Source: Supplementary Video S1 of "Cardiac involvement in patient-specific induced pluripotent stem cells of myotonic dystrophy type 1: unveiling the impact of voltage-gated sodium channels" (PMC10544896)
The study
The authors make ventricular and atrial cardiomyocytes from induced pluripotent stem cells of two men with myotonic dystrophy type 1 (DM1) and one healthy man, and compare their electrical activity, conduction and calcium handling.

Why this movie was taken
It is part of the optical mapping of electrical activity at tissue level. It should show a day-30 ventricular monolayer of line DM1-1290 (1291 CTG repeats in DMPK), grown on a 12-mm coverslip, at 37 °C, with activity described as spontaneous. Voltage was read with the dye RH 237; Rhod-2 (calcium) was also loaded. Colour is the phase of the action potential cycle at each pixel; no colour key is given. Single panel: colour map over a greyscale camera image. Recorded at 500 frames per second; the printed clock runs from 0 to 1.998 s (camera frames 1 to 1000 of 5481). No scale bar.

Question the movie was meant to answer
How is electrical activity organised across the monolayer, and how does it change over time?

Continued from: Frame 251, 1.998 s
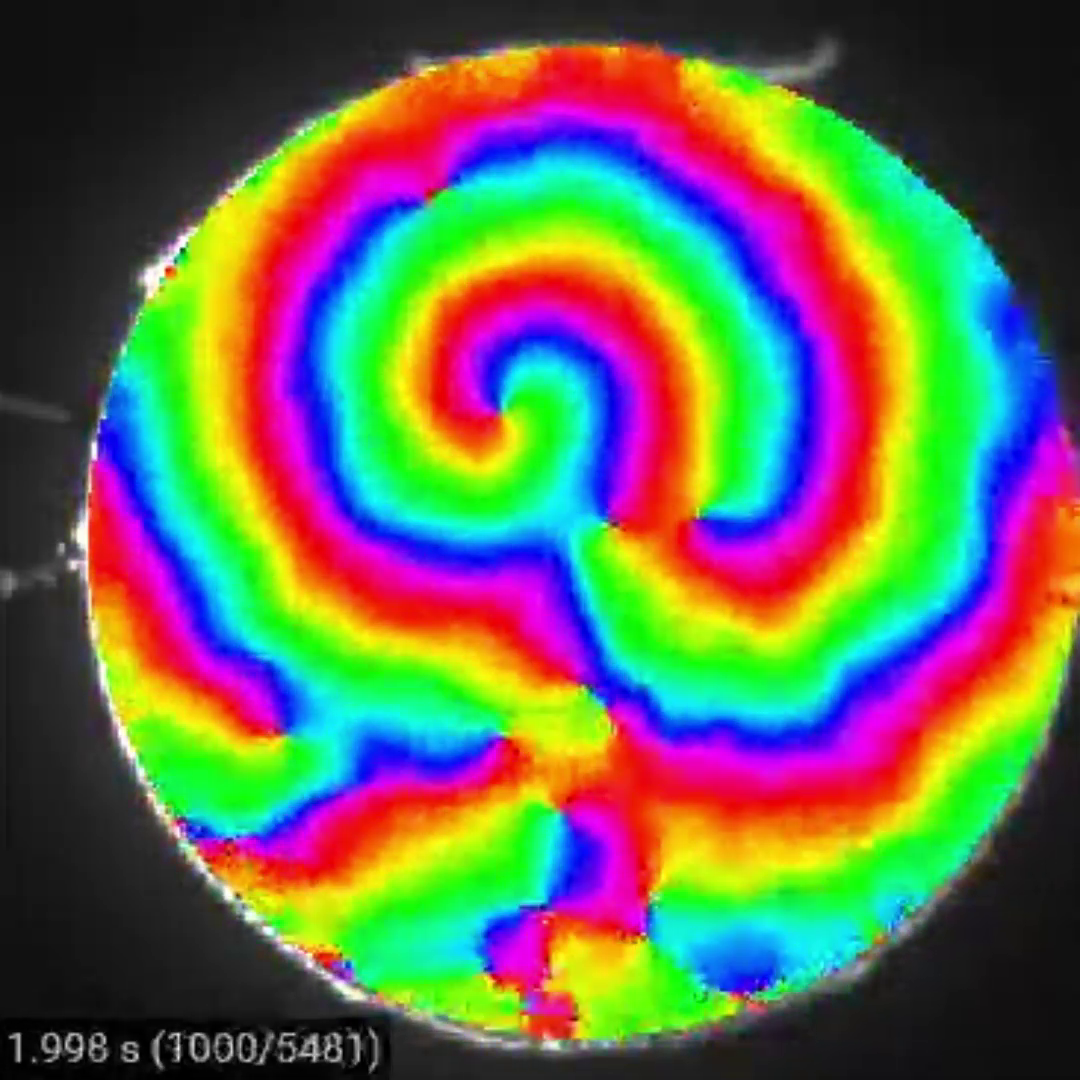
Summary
This sheet of iPSC-derived ventricular cardiomyocytes behaves as a coupled excitable medium: each cell excites its neighbours, then must recover before firing again. Throughout the clip, the wave re-excites tissue as it recovers, so re-entry sustains the rhythm without needing a pacemaker. Phases stepped at 0 s, probably because of the phase calculation (the companion atrial movie starts the same way), and were graded by 24 ms. The main spiral then turned counterclockwise just over five times by 1.998 s, 0.39 s per turn (about 150 per minute), around an almost fixed core. Two clockwise pivots below it and a counterclockwise one at lower left also persisted and completed as many turns. So did the two opposite ends of a small patch in the lower half. Fronts exchanged partners among them once per cycle: closely similar arrangements appeared at 462 ms, 832 ms, 1.192 s and 1.576 s. Fixed weak areas probably hold the pivots. If the disc is 12 mm wide, fronts lie about 2.5 mm apart and travel near 6 mm/s, roughly a tenth of the speed of DM1 or control monolayers paced at 1 Hz in other work (PMC7844414), so slow conduction probably gives each circuit room.

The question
Activity is organised as multi-pivot re-entry dominated by one anchored spiral, and it changes by cycling through a repeating sequence, without visible progress toward synchrony or breakup. The clip shows this clearly for its 2 s: the main pivots stay put from 0 to 1.998 s, and nearly all the sheet shares one 0.39 s cycle. The one clear extra wavebreak, at about 0.98–1.18 s above and left of the core, healed within about half a cycle. The fuller question is answered only partly. The clip covers 1000 of 5481 camera frames and misses how re-entry began. Phase maps hide signal amplitude and action potential shape, and the lower rim is unreliable. The companion movie, an atrial sheet of another DM1 line, also shows re-entry, at about 0.40 s, but it is not a control, so this pattern cannot be attributed to DM1.

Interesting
Two neighbouring pivots, roughly 1.3 mm apart if the disc is 12 mm wide, both turn clockwise and persist. Phase runs smoothly through the tissue between them, arguing against a single line of block. Confidence is high that they coexist, low on the cause. Staining for connexin 43, fibroblasts and cell alignment at both sites could test anchoring.

Cells above and left of the core usually kink the passing front, but break it for about 0.2 s near 1.1 s and more briefly near 1.54 and 1.94 s, without holding a lasting pivot. They probably conduct at the edge of failure. Confidence is high for the break, moderate for the cause. Pacing after ending re-entry, at increasing rates, would show whether delay becomes block.

The out-of-step cells below the spiral keep the sheet's average rate at a nearly constant offset, with fronts ending along their borders throughout. They slow briefly in some cycles, but not at a reliably fixed stage. Uneven input reaching them could explain this. Confidence is low, because a weak signal could mimic it. Raw RH 237 traces, compared with Rhod-2 at the same pixels, would test it.

